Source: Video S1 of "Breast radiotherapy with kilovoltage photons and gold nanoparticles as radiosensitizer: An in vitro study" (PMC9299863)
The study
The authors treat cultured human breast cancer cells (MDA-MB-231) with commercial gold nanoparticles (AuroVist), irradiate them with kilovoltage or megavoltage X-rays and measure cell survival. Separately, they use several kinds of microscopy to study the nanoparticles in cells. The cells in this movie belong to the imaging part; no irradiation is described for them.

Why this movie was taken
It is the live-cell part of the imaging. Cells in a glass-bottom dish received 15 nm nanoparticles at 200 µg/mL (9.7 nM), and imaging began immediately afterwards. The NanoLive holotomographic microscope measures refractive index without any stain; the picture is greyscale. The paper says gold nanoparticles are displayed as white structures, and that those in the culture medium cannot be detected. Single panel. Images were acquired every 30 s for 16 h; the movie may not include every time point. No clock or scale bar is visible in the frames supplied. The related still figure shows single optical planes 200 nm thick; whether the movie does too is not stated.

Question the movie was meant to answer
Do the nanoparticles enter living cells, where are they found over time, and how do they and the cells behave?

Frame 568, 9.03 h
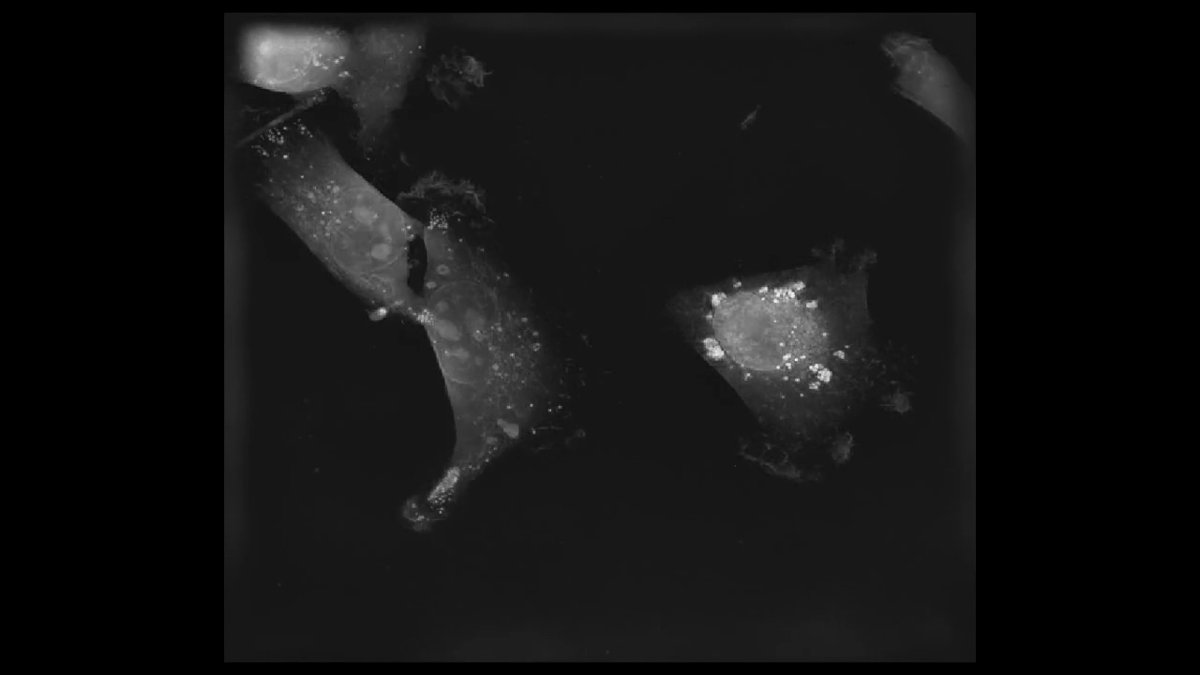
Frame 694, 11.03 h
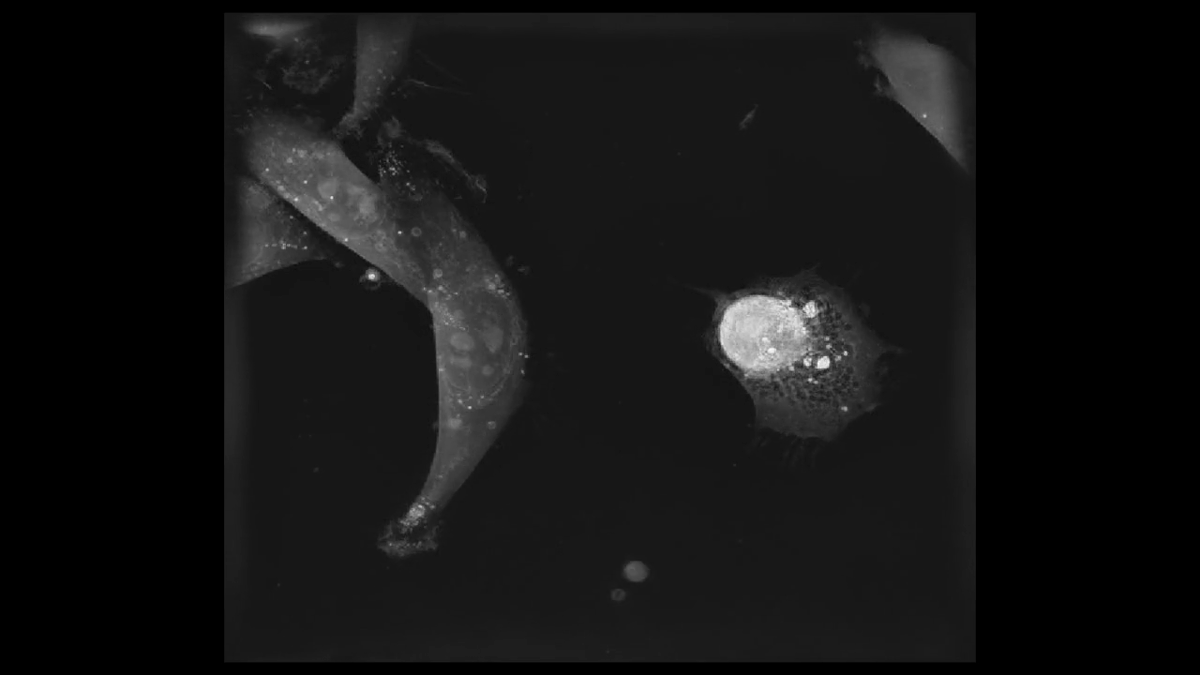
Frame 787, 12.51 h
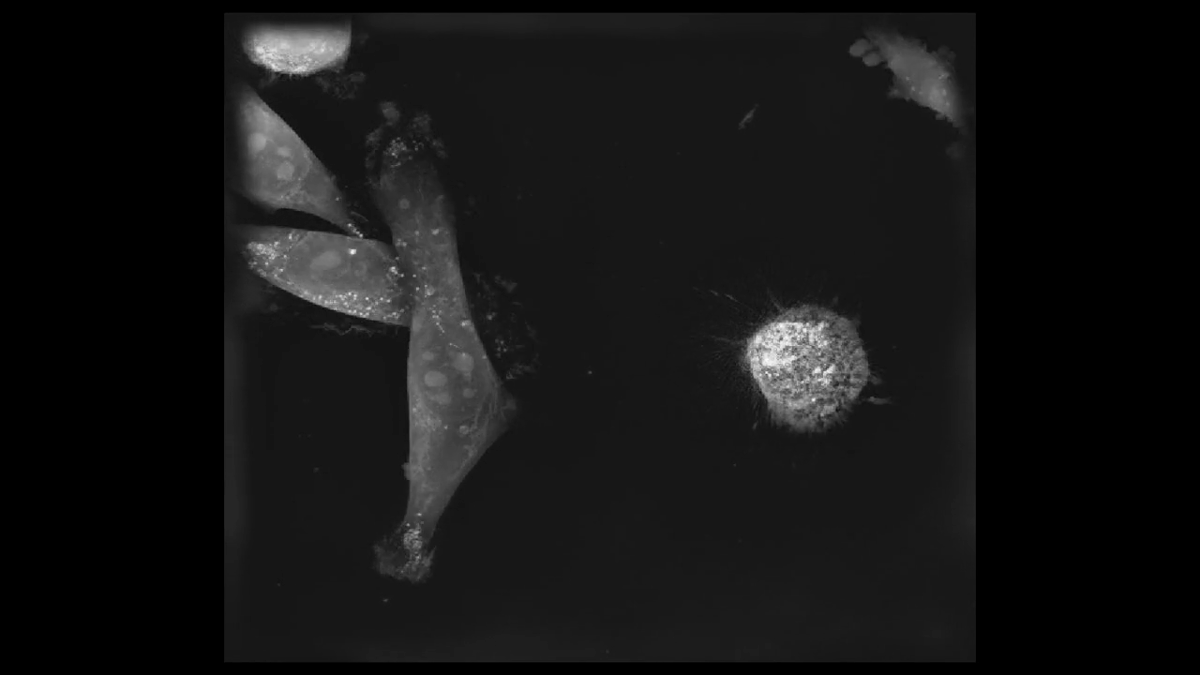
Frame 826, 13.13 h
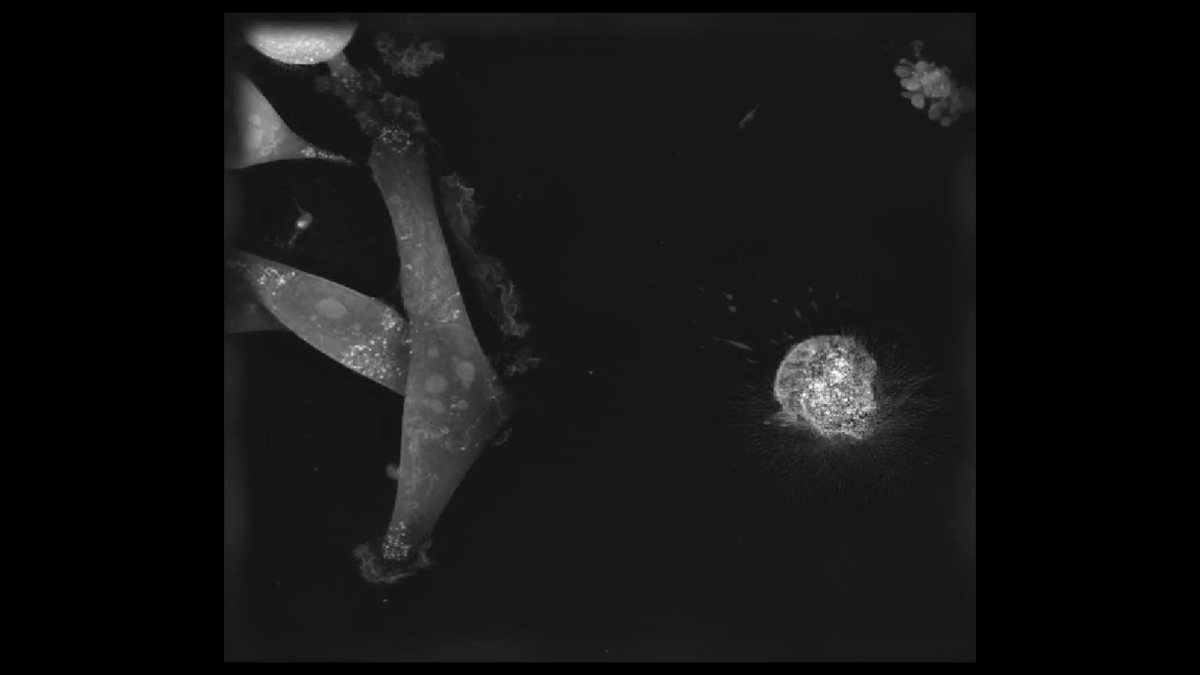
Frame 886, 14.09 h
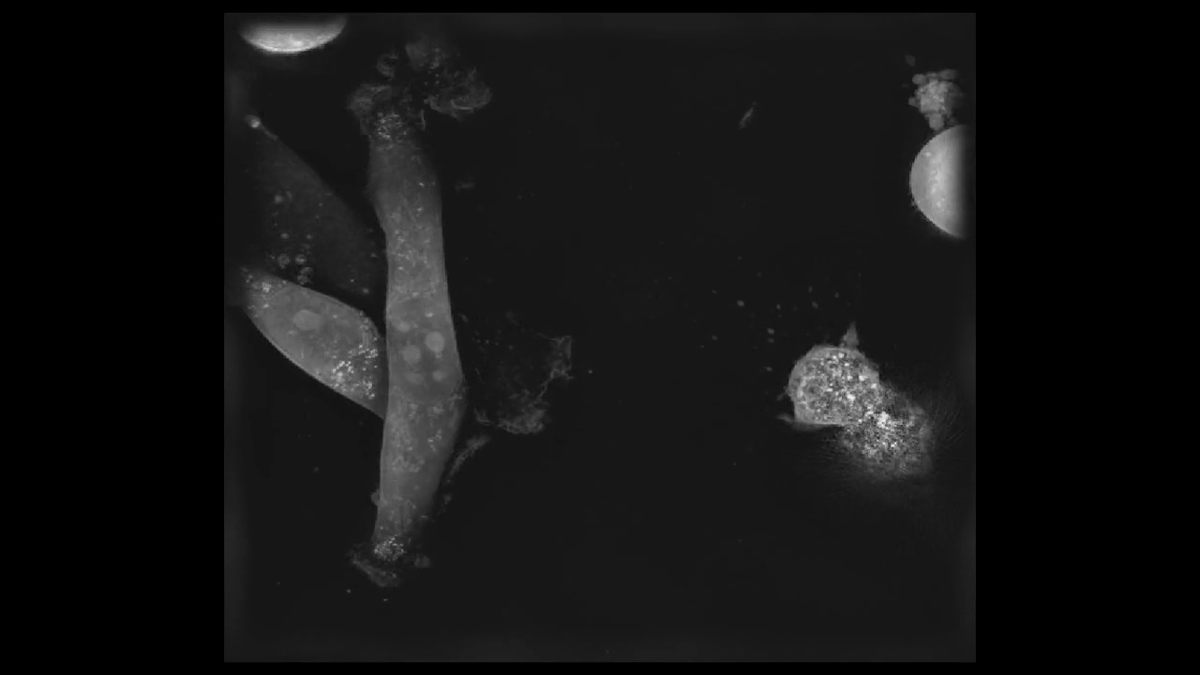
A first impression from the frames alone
The nucleus becomes dense before the cytoplasm fills with low-index vacuoles. Seen: ruffling fades, the nuclear region brightens sharply at about 9.5-9.9 h, and small dark vacuoles appear only from about 10.2 h, filling the still-attached cytoplasm by 11.03 h. Rounding follows at about 12.5 h without early blebs. Established: ordinary apoptosis usually shows shrinkage and blebbing, as the upper-edge cell does here, whereas methuosis and paraptosis vacuolate the cytoplasm. Inference: nuclear density changes first, as if nucleus and cytoplasm exchange water or the nucleus is squeezed upward, and the vacuoles could be swollen endolysosomes or ER. This cell also held the coarsest granule clusters, so lysosomal overload is an attractive but untested idea.

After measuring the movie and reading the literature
A dying cell compacts before bubbles fill it
In one gold-loaded breast cancer cell (1 of 1 that vacuolated), the region over the nucleus became smaller and about twice as bright over roughly two hours, and small dark vacuoles became detectable in the flat cytoplasm about half an hour to an hour behind that change, before the cell rounded up.

What could not be tested comes first: there are no depth stacks, markers or gold-free movie, so nuclear density, mechanism and any gold link stay open. Everything below rests on one cell (1 of 1 that vacuolated).

The isolated cell on the right carries coarse gold-like clusters and behaves normally for about eight hours: it ruffles, and its nucleus shows a clear rim and nucleolus. From about 8.9 h the area over the nucleus brightens gradually from 80 to about 170 grey levels by 11-11.5 h as the bright dome contracts. Dark round vacuoles leave baseline at about 9.9 h, first close to the dome, then outward until they fill the flat cytoplasm at about 11 h. The cell rounds at about 12.5 h.

The order reported by the first reader is seen, with a lead of 1.0 h by onset but only 0.45 h by half-rise. Clear vacuole profiles inserted into earlier frames were recovered 67-100% of the time. Against a clean order: that template came from vacuoles already detected, a weaker detector is slightly raised from 9.2 h, a small bump in spots precedes the nuclear onset, and the dome was shrinking from 7 h. Small or hidden vacuoles could have come earlier.

'The nucleus becomes dense' is less secure. From 8.5 to 10 h granular and fibrous cytoplasm gathers over and around the nucleus, hiding the rim, and the ring becomes as bright as the centre or brighter. Dome area falls about 30% while summed brightness rises about 13%, suggesting compaction of nucleus and perinuclear cytoplasm together. One neighbour rounding for mitosis brightened only from 81 to about 105, so some true densification is likely. Other cells also brightened, slightly on the left and from 29 to 57 at the right edge.

The vacuoles are uniform, dark and distinct from the bright granules, which gives no support to swollen gold-filled lysosomes; ER, mitochondria or empty endosomes remain open. The right-edge cell dies by blebbing without visible vacuoles.

The source paper already notes that this cell 'underwent a wide cellular vacuolization, a clear sign of cellular stress', but not the compaction, and it finds no significant toxicity. The other movie is fixed-cell SEM. 'Fried-egg' dying cells and high-index condensed nuclei are known, and this line can vacuolate and undergo apoptosis together. What is left is a modest detail of timing in one cell. Stacks, a nuclear marker and ER or lysosome dyes, with and without gold, would settle it.

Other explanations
1. Optical or geometric effect: the nucleus moves in depth or is squeezed upward with no density change. About 20%. For: the display brightens when a cell rounds, and whether the movie is a plane or a projection is not documented. Against: area shrinks together with brightening, and the level exceeds a round mitotic cell. Not decidable without stacks.
2. True early nuclear condensation (pyknosis) driving the sequence, with water passing between compartments. About 20%. For: final nuclear level and smooth round outline. Against: the ring matches or exceeds the centre at 9.7-10.6 h, and cytoplasm visibly overlies the nucleus. The water exchange is untested.
3. Vacuoles came first, or together, but were not detected. About 20%. For: tiny vacuoles or ones within the dome are not excluded, the control used clear vacuoles only, and the first detector is slightly raised from 9.2 h. Against: clear full-size vacuoles are recovered 67-100% before onset.
4. Gold-loaded lysosomes swelling into the vacuoles. About 10%. For: this cell held coarse clusters, and gold sits in vesicles by TEM. Against: vacuoles are many, uniform, dark and separate from the bright granules, which persist between them. Empty endosomes, ER or mitochondria fit equally or better.
5. Light or incubation stress, or spontaneous death. Cannot be separated from a gold effect: no gold-free movie exists.
These overlap and need not sum to one with the main reading.

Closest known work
Nearest: PMC9299863 (source, opened) reports the vacuolization of this same cell. Left as new: only the earlier compaction and its timing, in that one cell.
PMC9047449 (opened, passages only): time-lapse phase imaging of dying cells defines a 'fried-egg score' for peripheral volume decrease and a 'nuclear edge score' for the sharp nuclear boundary of apoptotic cells. Same: dense centre and thin periphery. Differs: vacuolation did not come up in the passages returned.
PMC11174527 (opened, passages): holographic tomography of fixed SH-SY5Y cells; apoptotic nuclei are smaller, with significantly higher refractive index. Same: compact high-index nucleus. Differs: fixed endpoints, no vacuole order.
PMC5199013 (opened, passages): withaferin A vacuolates MDA-MB-231 cells (ER and mitochondria) and in this line causes apoptosis along with paraptosis. Same line, vacuoles filling the cytoplasm; no gold, no such order in the passages read.
PMC7910564 (opened, passages): melanoma cells with vacuolization and chromatin condensation; not timed against each other in the passages read.
PMC12238333 (opened, passages): thapsigargin, rapid vacuolization with slight chromatin condensation, fixed time points.
PMC3187731 (opened, passages): gold nanoparticles in rat liver give vacuolation and pyknosis in fixed tissue; no live order.
PMC6994697 (opened, passages): phase-imaging dynamics of apoptotic and lytic death.
PMC6208102 (seen in search only): gold and silica nanoparticles and lysosomal alkalinization.

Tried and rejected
First vacuole detector (ring-sector contrast) found only 7-60% of injected spots; replaced by a Hessian detector with an injected-vacuole control, itself built from vacuoles it had detected, so favourable to clear ones. Gold area over time not used: its threshold depends on the rising local background. Automatic dome size includes perinuclear cytoplasm, so it is not nuclear area. Counts fall after 11.3 h as vacuoles crowd and the mask shrinks; not taken as loss of vacuoles. Display drift, repeated frames and saturation checked and rejected as main causes.

